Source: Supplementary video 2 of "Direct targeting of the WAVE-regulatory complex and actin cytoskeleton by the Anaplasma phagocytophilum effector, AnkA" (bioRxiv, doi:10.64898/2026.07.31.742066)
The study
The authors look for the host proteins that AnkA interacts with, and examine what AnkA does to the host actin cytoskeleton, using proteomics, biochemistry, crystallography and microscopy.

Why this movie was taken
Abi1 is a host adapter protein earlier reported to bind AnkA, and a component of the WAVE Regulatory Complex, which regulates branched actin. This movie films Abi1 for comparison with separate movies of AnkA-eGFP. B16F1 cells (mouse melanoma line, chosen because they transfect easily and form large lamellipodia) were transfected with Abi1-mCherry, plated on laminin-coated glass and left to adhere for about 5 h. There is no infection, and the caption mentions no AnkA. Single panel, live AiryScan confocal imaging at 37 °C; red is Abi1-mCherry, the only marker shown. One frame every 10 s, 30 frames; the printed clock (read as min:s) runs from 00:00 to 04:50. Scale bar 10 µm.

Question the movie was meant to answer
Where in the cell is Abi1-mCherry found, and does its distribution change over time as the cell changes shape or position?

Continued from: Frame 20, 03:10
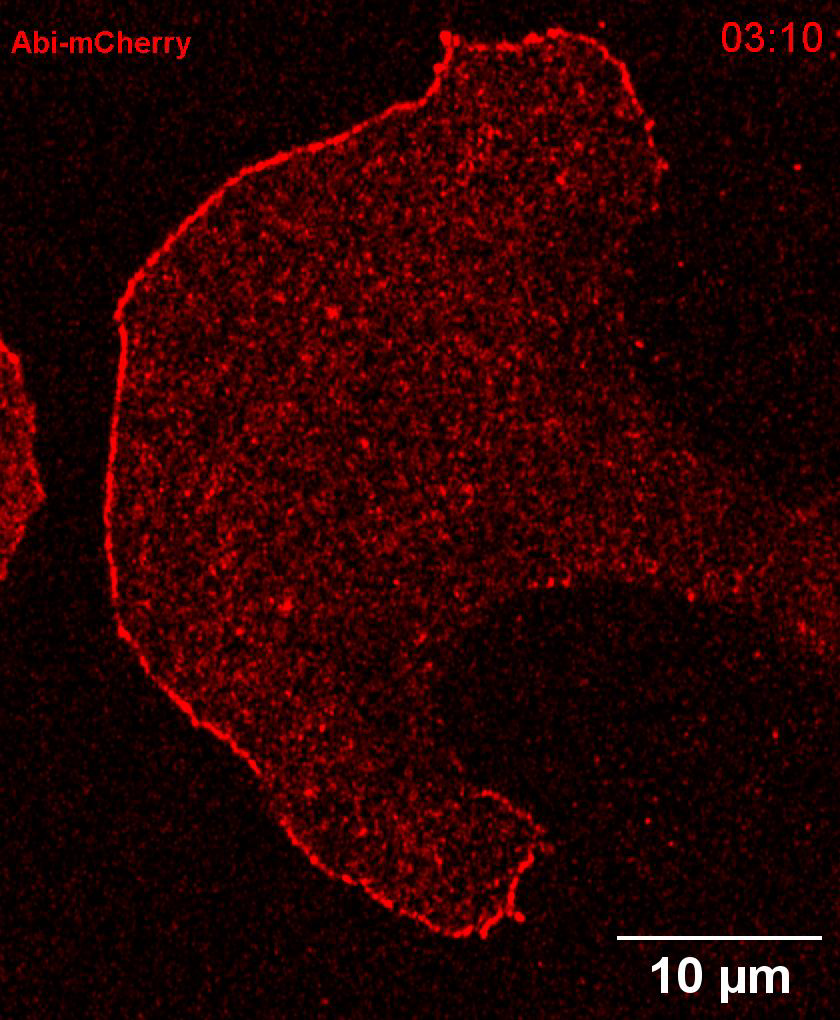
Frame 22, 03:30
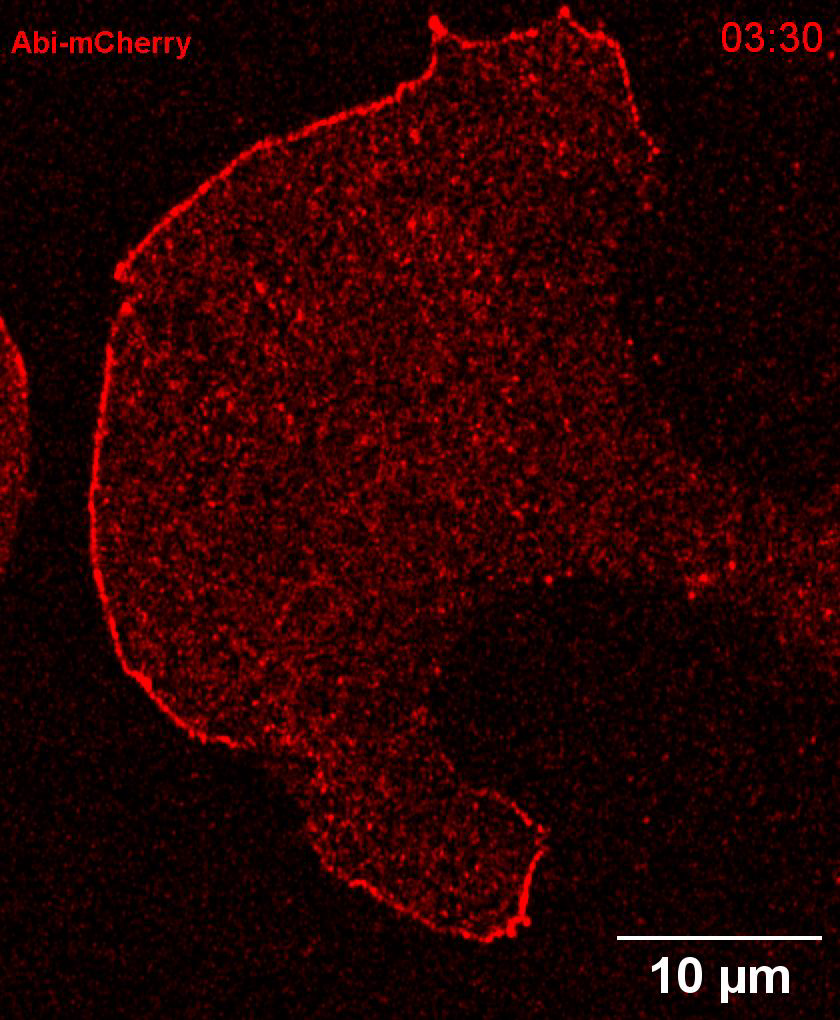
The cell loses its lower flank again, so the repair at 03:10 was only a pause. By 03:20 Abi1 is missing over about 6–7 µm there, and the edge pulls in roughly 1–2 µm, leaving a concave notch between the main lamellipodium and the lower lobe. By 03:30 the main front's Abi1 line bends into the notch and has regained about 1 µm of the break, so this failure is not yet traveling upward. The lobe keeps its Abi1 rim on both sides, suggesting a local defect in adhesion or Rac activity rather than cell-wide loss of recruitment.

The older step at the upper front has also reopened. It is almost bridged at 03:20, but ten seconds later an Abi1 gap of about 1.5 µm separates two knobs, and the edge there stalls while the rim on either side gains about 0.5–1 µm. Abi1 thus still tracks protrusion.

At the upper tip, two Abi1-rich corners advance about 1 µm while the rim between them lags, perhaps because membrane is stretched between microspikes.

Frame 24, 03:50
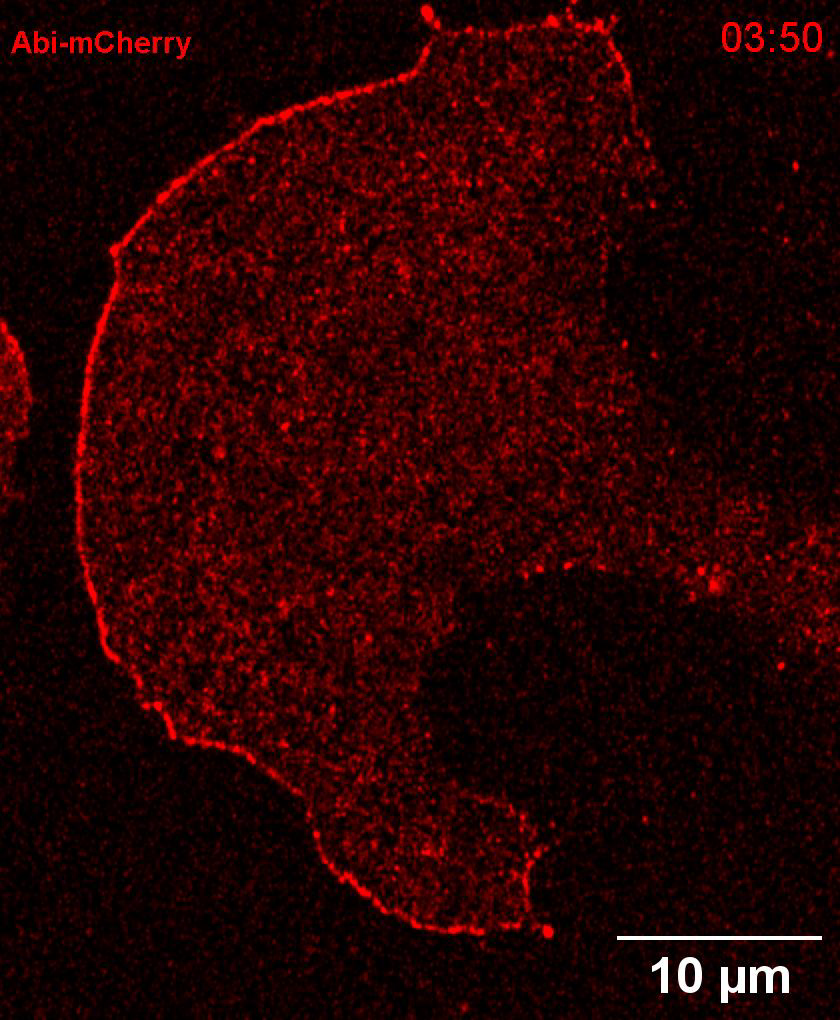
The cell is restoring Abi1 along both of its interrupted edges, giving a nearly continuous leading rim. In the lower notch, the line is still patchy at 03:40 but by 03:50 spans the whole break to the lobe. The edge lies close to where it was at 03:30, so the complex apparently returned to a retracted membrane before much new outward growth. That order fits recruitment preceding renewed branching, though brief protrusion could be missed. Just above, the Abi1 line turns jagged over about 4 µm, perhaps the start of another failure.

The upper step remains open at 03:40 and is bridged by 03:50, leaving a kink that has shifted roughly 1 µm along the front. Most of this front gains about 0.7–1.2 µm, still 2–3 µm/min.

Margins facing the cell body behave differently: on the lobe and beside the upper tip, Abi1 thins into puncta as the edge draws in by up to about 1 µm. Rac activity is probably being lost there again, so the lobe's inward-facing Abi1 rim was temporary. A knob at the lobe's end moves outward about 1 µm, possibly a microspike tip.

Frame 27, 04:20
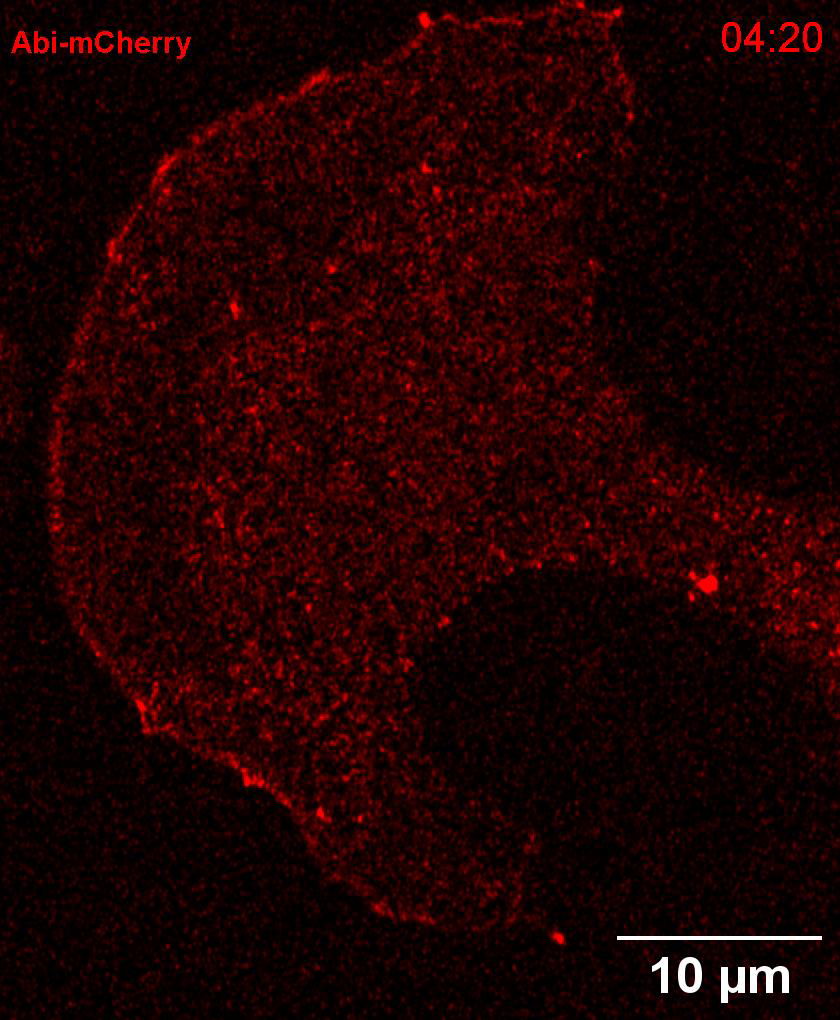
The cell keeps protruding across its main front, and the flank that looked ready to fail holds instead. By 04:00 Abi1 runs smoothly through the jagged stretch and notch, and the notch then fills by about 1 µm, consistent with renewed branching after Abi1's return. The 03:50 jaggedness was therefore not an immediate collapse, though a corner and uneven Abi1 line reappear there from 04:10. The middle front gains about 1.2 µm in 30 s, its usual pace, while the lobe's outer edge barely moves.

The upper step opens briefly at 04:00, with a short Abi1 gap, and is bridged by 04:10. Its kink shows almost no net advance while both sides gain 0.7–1 µm, so it remains a local weak point.

Abi1 also gathers away from the front: on the neck's concave margin, a diffuse patch at 03:50 becomes a compact spot by 04:00 and is about 1.7 times brighter by 04:10, while the surrounding neck stays steady. This accumulation is therefore probably real, perhaps a vesicle cluster or aggregate.

At 04:20 Abi1 looks blurred and dim along most of the rim, but the neighbor fades too and the neck sharpens. Focus probably moved up, so this does not show that the complex left the edge.

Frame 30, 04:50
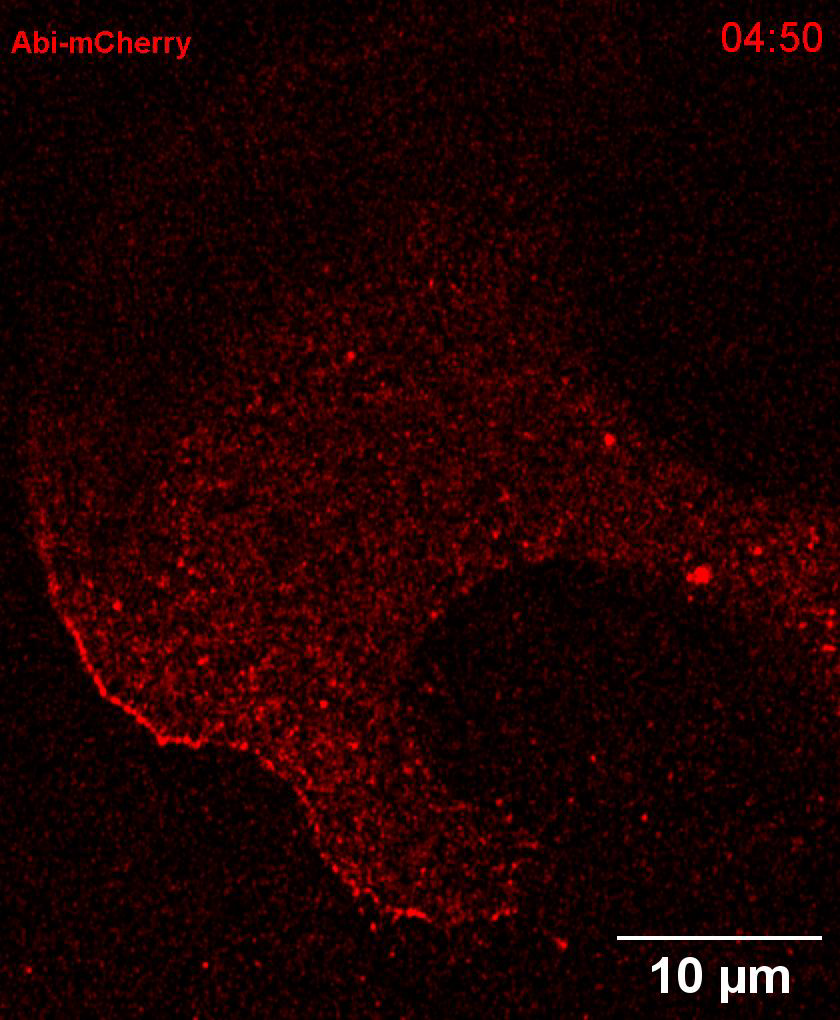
The cell pulls in its lower flank once more, and the retracted membrane keeps its Abi1. The flank carries a strong line at 04:30; by 04:40 it has drawn in roughly 1.5 µm, leaving a notch beside a corner. By 04:50 the part next to the corner has moved back out by about 0.3–0.7 µm beneath a nearly continuous Abi1 line, while the stretch nearer the lobe draws in by up to a further 0.7 µm, so the failure shifts toward the lobe. Loss of adhesion or network pulling probably drove it, since a break in Abi1 did not precede it; Abi1 at the edge therefore does not guarantee protrusion. The middle front still gains about 0.7–1 µm.

By 04:40 the higher focus leaves a dim margin about 6–7 µm wide behind the front, and a row of Abi1 spots marks its inner border. The thin lamellipodium probably gives way there to thicker cytoplasm, so the spots, like the earlier band, probably lie on the upper surface or inside the cell rather than at adhesions. At 04:50 the upper lamellipodium loses both rim and interior signal while specks on the glass return, so uneven focus explains this better than Abi1 loss or collapse.

Overall, Abi1 is enriched at the lamellipodial rim, follows its advance, and disappears and returns locally during edge failures. That fits dynamic WAVE complex recruitment, although its activity was not measured.

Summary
This melanoma cell drives a broad lamellipodium over laminin, with Abi1, a WAVE Regulatory Complex subunit, concentrated at its rim. From other work, Rac recruits and activates this complex at the membrane, where it promotes Arp2/3 branching (PMC7348743); neither Rac activity nor actin was imaged here. The middle front advances about 8–10 µm over the movie, often at 2–3 µm/min between setbacks.

The lower flank is less stable. It collapses by up to about 1.5 µm at 00:50–01:00 and loses Abi1, and the defect spreads both toward the lobe and along the rim toward the middle front, where Abi1 bridges it by 01:50. At 02:10 the flank pulls back about 1 µm with a probable ruffle, and a second defect travels to the upper front, stalling by 03:10. Failures at 02:50 and 03:20 stay local. After the latter, Abi1 relines the notch by 03:50 and the edge refills by 04:20. At 04:40 the flank retracts while keeping Abi1. The lower lobe makes little net progress, so the cell becomes indented between lobe and main front. Weak adhesion or fluctuating Rac signaling could explain this.

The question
Abi1-mCherry is found mainly in a thin line at the lamellipodial rim, with weaker grainy signal and spots inside. The line follows the advancing front (00:00, 00:40, 02:30, 03:30). Its distribution does change: Abi1 thins or disappears at failing stretches (01:00, 01:20, 02:30, 03:30) and returns during repair (01:50, 03:50). Margins facing the cell body mostly lack a continuous line, although the ends gain and lose one.

The movie answers clearly for rim location and tracking, but only partly for cause, because this is one cell, one marker and 10 s sampling. Focus changes dim the cell from 01:10 to 01:40, again from 04:20, and hide the upper rim at 04:50. It shows nothing about AnkA.

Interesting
1. Two failures spread along the rim from the lower flank (00:50–01:50, 02:10–03:10), the first in both directions. They could be Rac signaling waves or spreading adhesion failure. Lateral spread of lamellipodia from a site of Rac activation is known in fibroblasts (PMC7407199). I am confident of the movement, not its cause. Test by imaging Abi1 with a Rac sensor and an adhesion marker, and by locally photoactivating or inhibiting Rac.

2. Abi1 and edge motion can separate: Abi1 relines the notch before much outward growth (03:30–04:20), yet the flank retracts with Abi1 present (04:40). Recruitment may permit protrusion without guaranteeing it. Moderate confidence, from few events. Test with faster imaging of Abi1, Arp2/3 and actin, plus TIRF to keep focus on the basal edge.

3. Abi1 spots form two populations. A row 4–7 µm behind the front shows when focus rises (00:40, 01:50, 04:40), probably where the thin lamellipodium meets thicker cytoplasm; the separate AnkA-eGFP cell shows a similar spot row in focus-shifted frames. A spot on the neck's margin instead grows from 03:50 to 04:10 in steady focus, so it is probably a real accumulation, such as a vesicle cluster or overexpression aggregate. Moderate confidence in the growth, low in identity. Test with z-stacks, endosome and adhesion markers, and endogenously tagged Abi1.

